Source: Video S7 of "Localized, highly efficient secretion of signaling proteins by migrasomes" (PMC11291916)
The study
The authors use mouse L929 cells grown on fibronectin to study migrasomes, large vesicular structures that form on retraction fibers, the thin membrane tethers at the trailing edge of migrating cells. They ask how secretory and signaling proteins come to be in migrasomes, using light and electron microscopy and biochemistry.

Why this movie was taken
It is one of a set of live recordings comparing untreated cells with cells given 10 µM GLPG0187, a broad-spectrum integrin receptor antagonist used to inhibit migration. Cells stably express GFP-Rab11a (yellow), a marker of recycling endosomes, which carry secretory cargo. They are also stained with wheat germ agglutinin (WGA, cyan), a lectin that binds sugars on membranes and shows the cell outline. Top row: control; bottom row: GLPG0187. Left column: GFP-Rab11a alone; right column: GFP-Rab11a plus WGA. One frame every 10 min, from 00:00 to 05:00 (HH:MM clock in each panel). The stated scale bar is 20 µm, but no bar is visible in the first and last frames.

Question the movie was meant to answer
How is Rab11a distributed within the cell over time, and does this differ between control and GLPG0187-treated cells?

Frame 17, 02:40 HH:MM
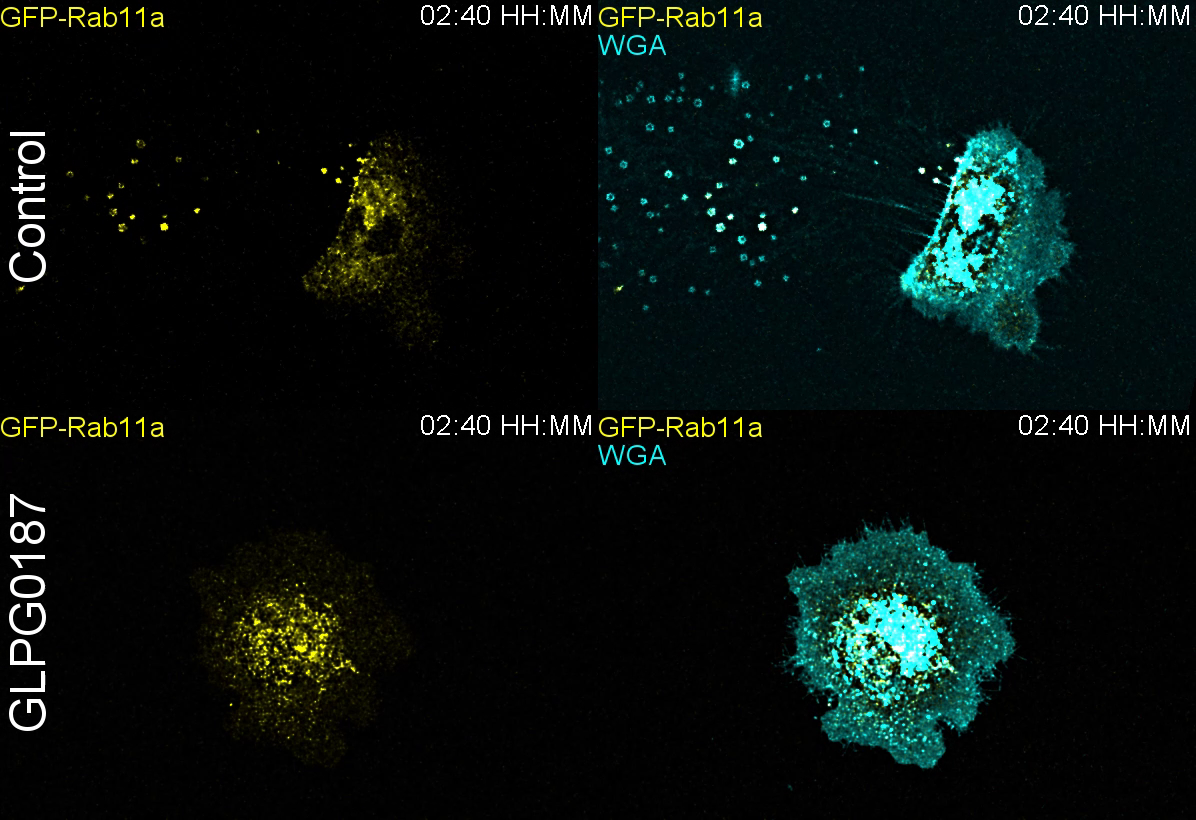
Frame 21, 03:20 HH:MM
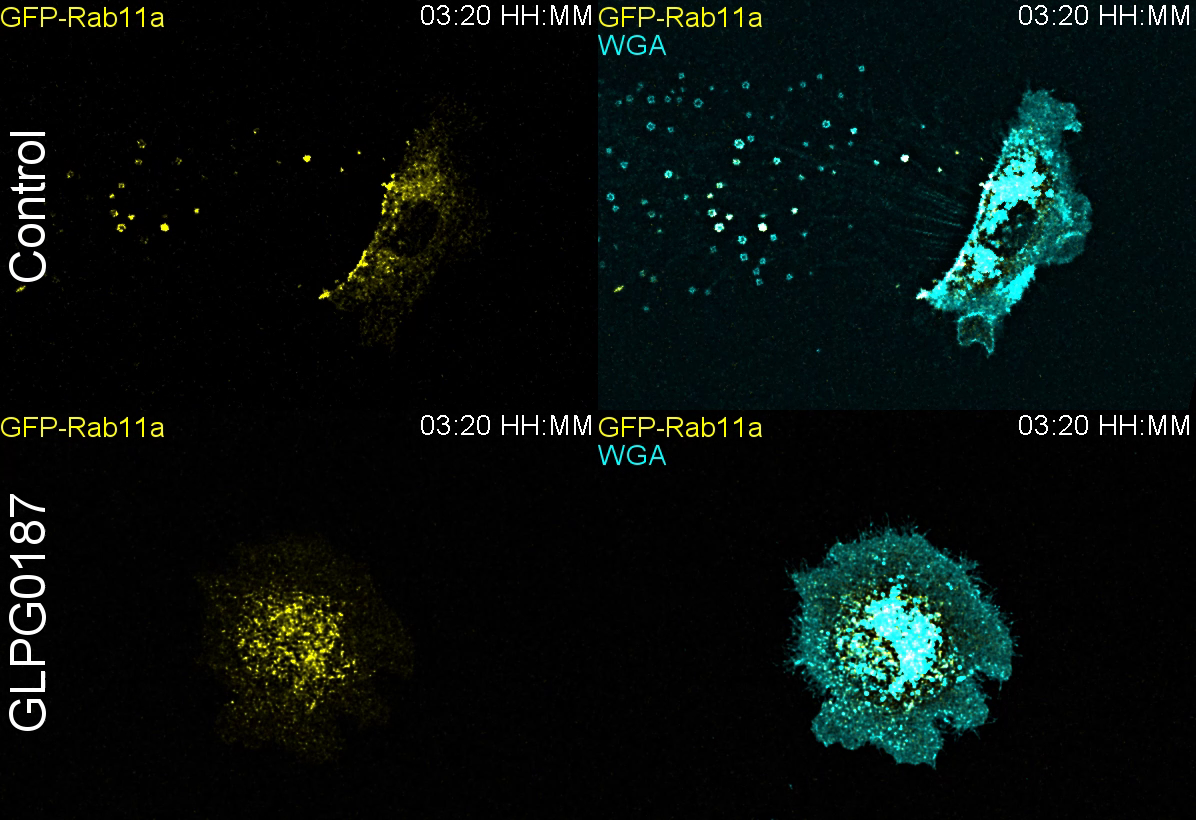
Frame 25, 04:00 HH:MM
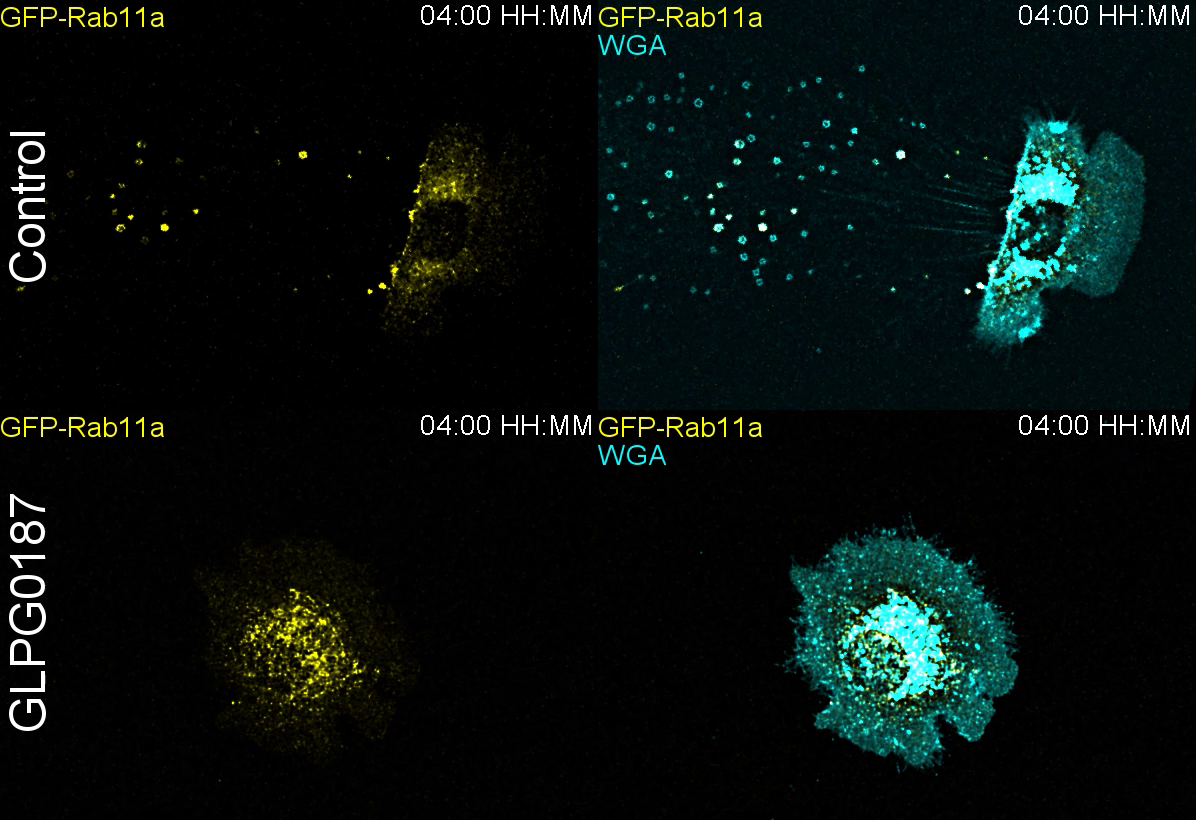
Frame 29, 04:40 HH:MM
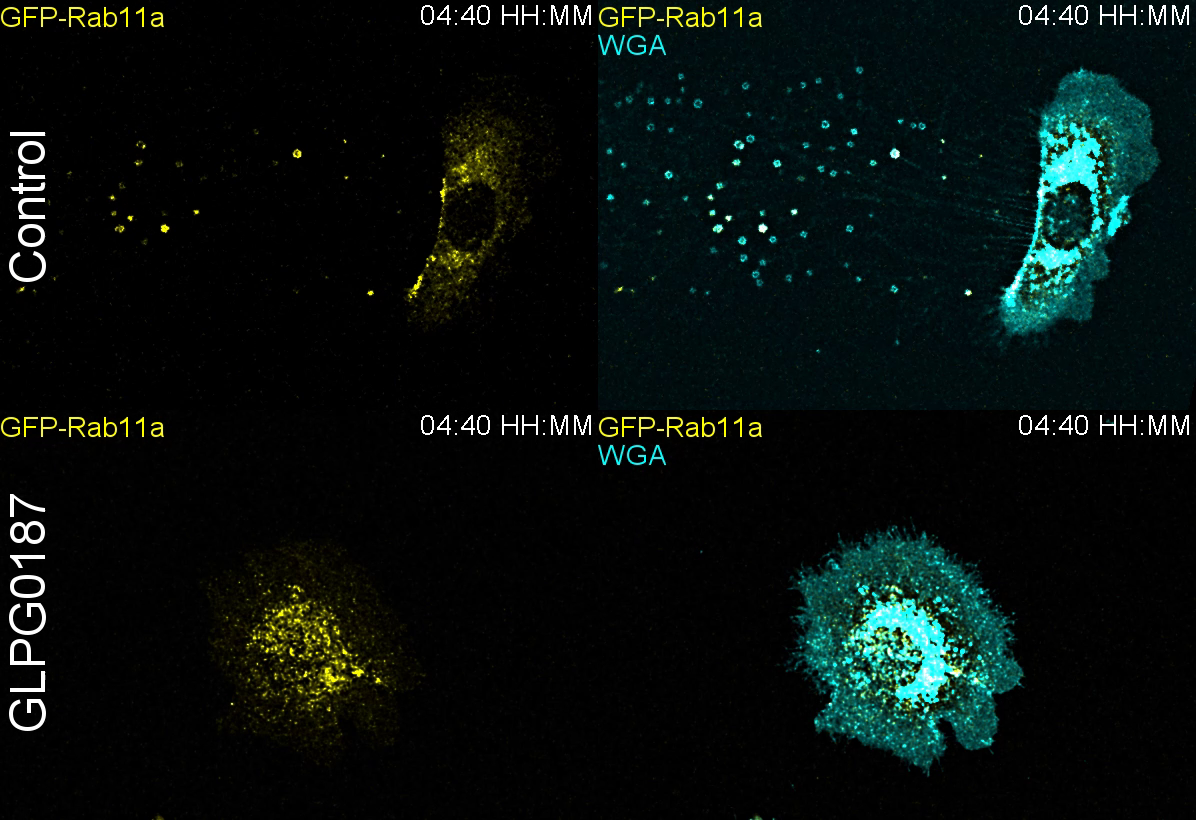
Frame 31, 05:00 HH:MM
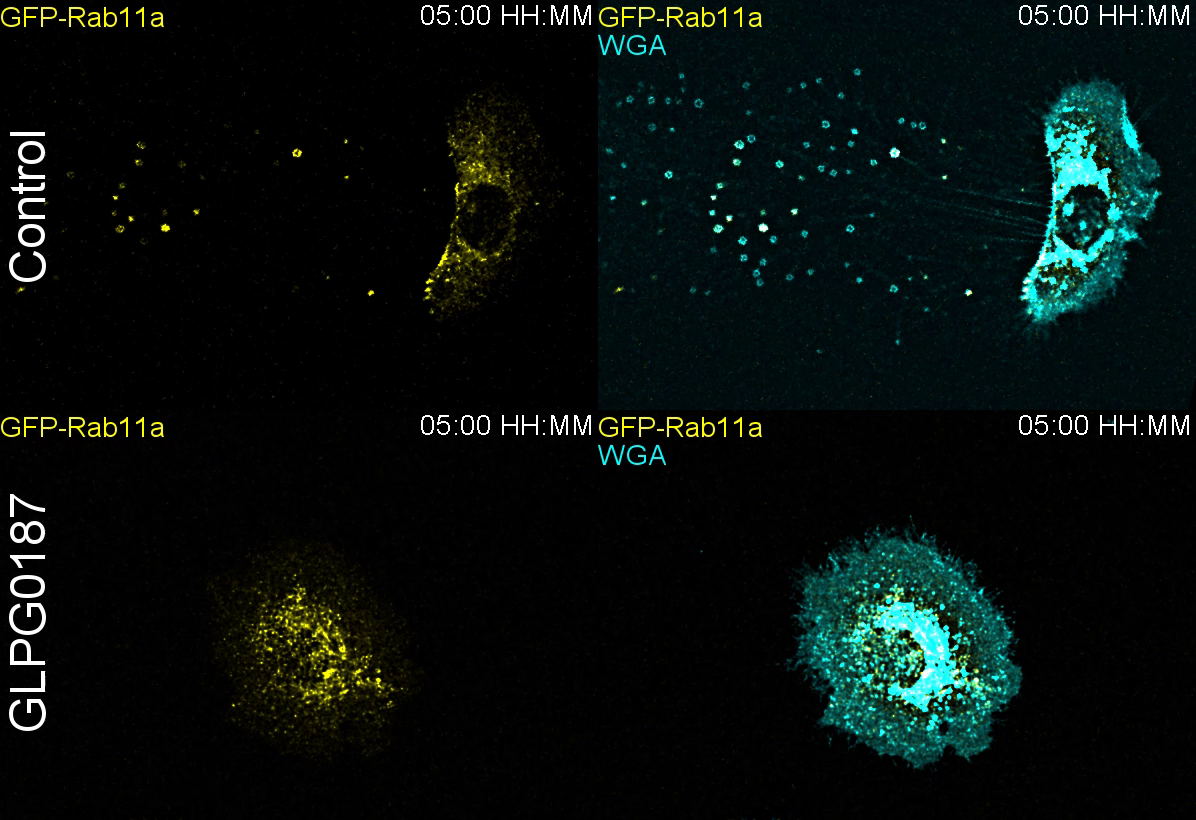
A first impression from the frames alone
In paired rear clusters the outer one stays on the substrate and the inner one returns to the cell. Seen twice, at opposite ends of the rear and more than an hour apart: the outer Rab11a- and WGA-positive vesicle stays outside the cell while its inner neighbor moves forward with the edge and merges into a bright edge signal. Inference: there may be a commitment step, set by anchorage to fibronectin or by the width of the neck, that decides whether loaded membrane is released or reclaimed. Ten-minute sampling cannot exclude that the inner vesicle was simply overtaken or lost its signal.

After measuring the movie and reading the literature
Cell rear bulges split: tip stays, base retracts
In one crawling cell, three bright bulges at its back split in two, with the outer part left outside and the inner part following or disappearing toward the cell, though whether its contents truly go back inside was not tested.

A migrating L929 cell trails Rab11a-loaded membrane at its rear. The first reader saw two pairs part company and proposed a commitment step set by anchorage or neck width. That cause is untested: no adhesion label, neck width or photoconversion exists here. What can be checked is movement, in three events in one cell.

In the upper pair a bilobed club at 02:30 becomes two bodies at 02:40. The inner one travels about 36 px with the receding edge and reaches it by 03:10 at roughly constant brightness. Nearby deposits stay still, so this is not stage drift. The outer body remains outside but drifts rearward 27 px and brightens. In the lower pair one club is dragged forward and splits; the outer piece stays within 2 px for over an hour. The inner piece was never a free vesicle, only a bump joined to the cell. In a third, unlisted case (00:30-00:50) the dimmer outer body stays and the brighter inner one vanishes within one frame gap. So the outer is left in three of three, but the inner is followed to contact as a separate body in one.

Connection to the cell is suggestive, not decisive. The inner body has a WGA bridge in at least one frame in all three events, and the outer has none resolved after separation. Yet the upper inner body moved on without a resolved bridge, an almost unbridged dim vesicle moved about 11 px, and the third outer body was bridged earlier and still left behind. Position is not the rule either: a dim vesicle inward of the upper outer body stayed.

The 30-s Myo5a movie S4 shows one clear split: about 20,000 units remain outside and about 48,000 move toward the edge, from about 105,000 two frames before. A neighbouring cluster also moves back to the edge. Against a clean reading, the S4 outer body later shifts toward the edge and dims, signal may have left the imaging plane, and Myo5a is not Rab11a. In S3, one uninspected track of 107 moved forward. S5 and S6 could not be scored.

The simplest account is stretching and splitting of a club, with the part nearer the cell carried along; necking and return of contents are inferred. The paper reports clusters left behind and uses this movie for rear polarization. Shrinking versus stable migrasomes are known. Partial retrieval was not found in the passages read. This is a modest new case of a known kind.

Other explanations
1. Anchorage to fibronectin or integrin sets fate: not testable here. Lower outer is immobile (for); upper outer drifts 27 px (against firm anchorage). About 35% as a contributor, not exclusive.
2. Inner simply overtaken by the edge: unlikely for the upper, which moved about 36 px forward; the rear edge recedes.
3. Inner faded or burst and a new edge cluster was misread as it (about 25%): strongest for the third event, with one 10-min gap. Against, for the upper: steady brightness at frames 17-19 and progressive positions.
4. Swelling that shrinks without TSPAN4 (known, PMC9950420), about 20%: explains loss, not forward movement. TSPAN4 is unlabelled in S7.
5. Stage drift: excluded for these objects by static neighbours.

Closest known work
Nearest: PMC9950420 (opened, passages): two populations of migrasomes, growing and stable or forming and shrinking back, separated by TSPAN4 signal. Same: divergent fate with a stabilisation step. Differs: swelling dissipates on the fibre; here a rear club splits and its inner part moves with the cell.
PMC11291916 (opened, passages): clusters at fibre bases and left behind are reported. Left as new: the split of one club with the inner part following the cell, 3 events in 1 cell plus 1 in S4.
PMC12408842 (opened, passages): review; stiff tetraspanin domains prevent shrinking and limit exchange; no retrieval passage found.
PMC5674152, PMC10397319 (search openings only): integrin recruitment at migrasome sites.
Searches 13, 14, 25, 26, 33, 37 gave no report of paired-cluster retrieval.

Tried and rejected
A check cell mask broke in frames 25, 26, 28 and 29; replaced by the mask in a check. First S3 tracker used a wrong cell mask (about 5,200 px), so its zero was discarded. Mask-free S3 tracking found an injected synthetic mover (51 px); real data gave 107 tracks, one with 43 px forward, (503,581) to (504,521), not inspected. Shift estimates for frames 1-3 are unreliable because the cell edge lies in the window. Edge distance alone and WGA connection alone were both rejected as fate rules by the counterexamples listed. GFP conservation at merging could not be tested against the bright edge and saturation.

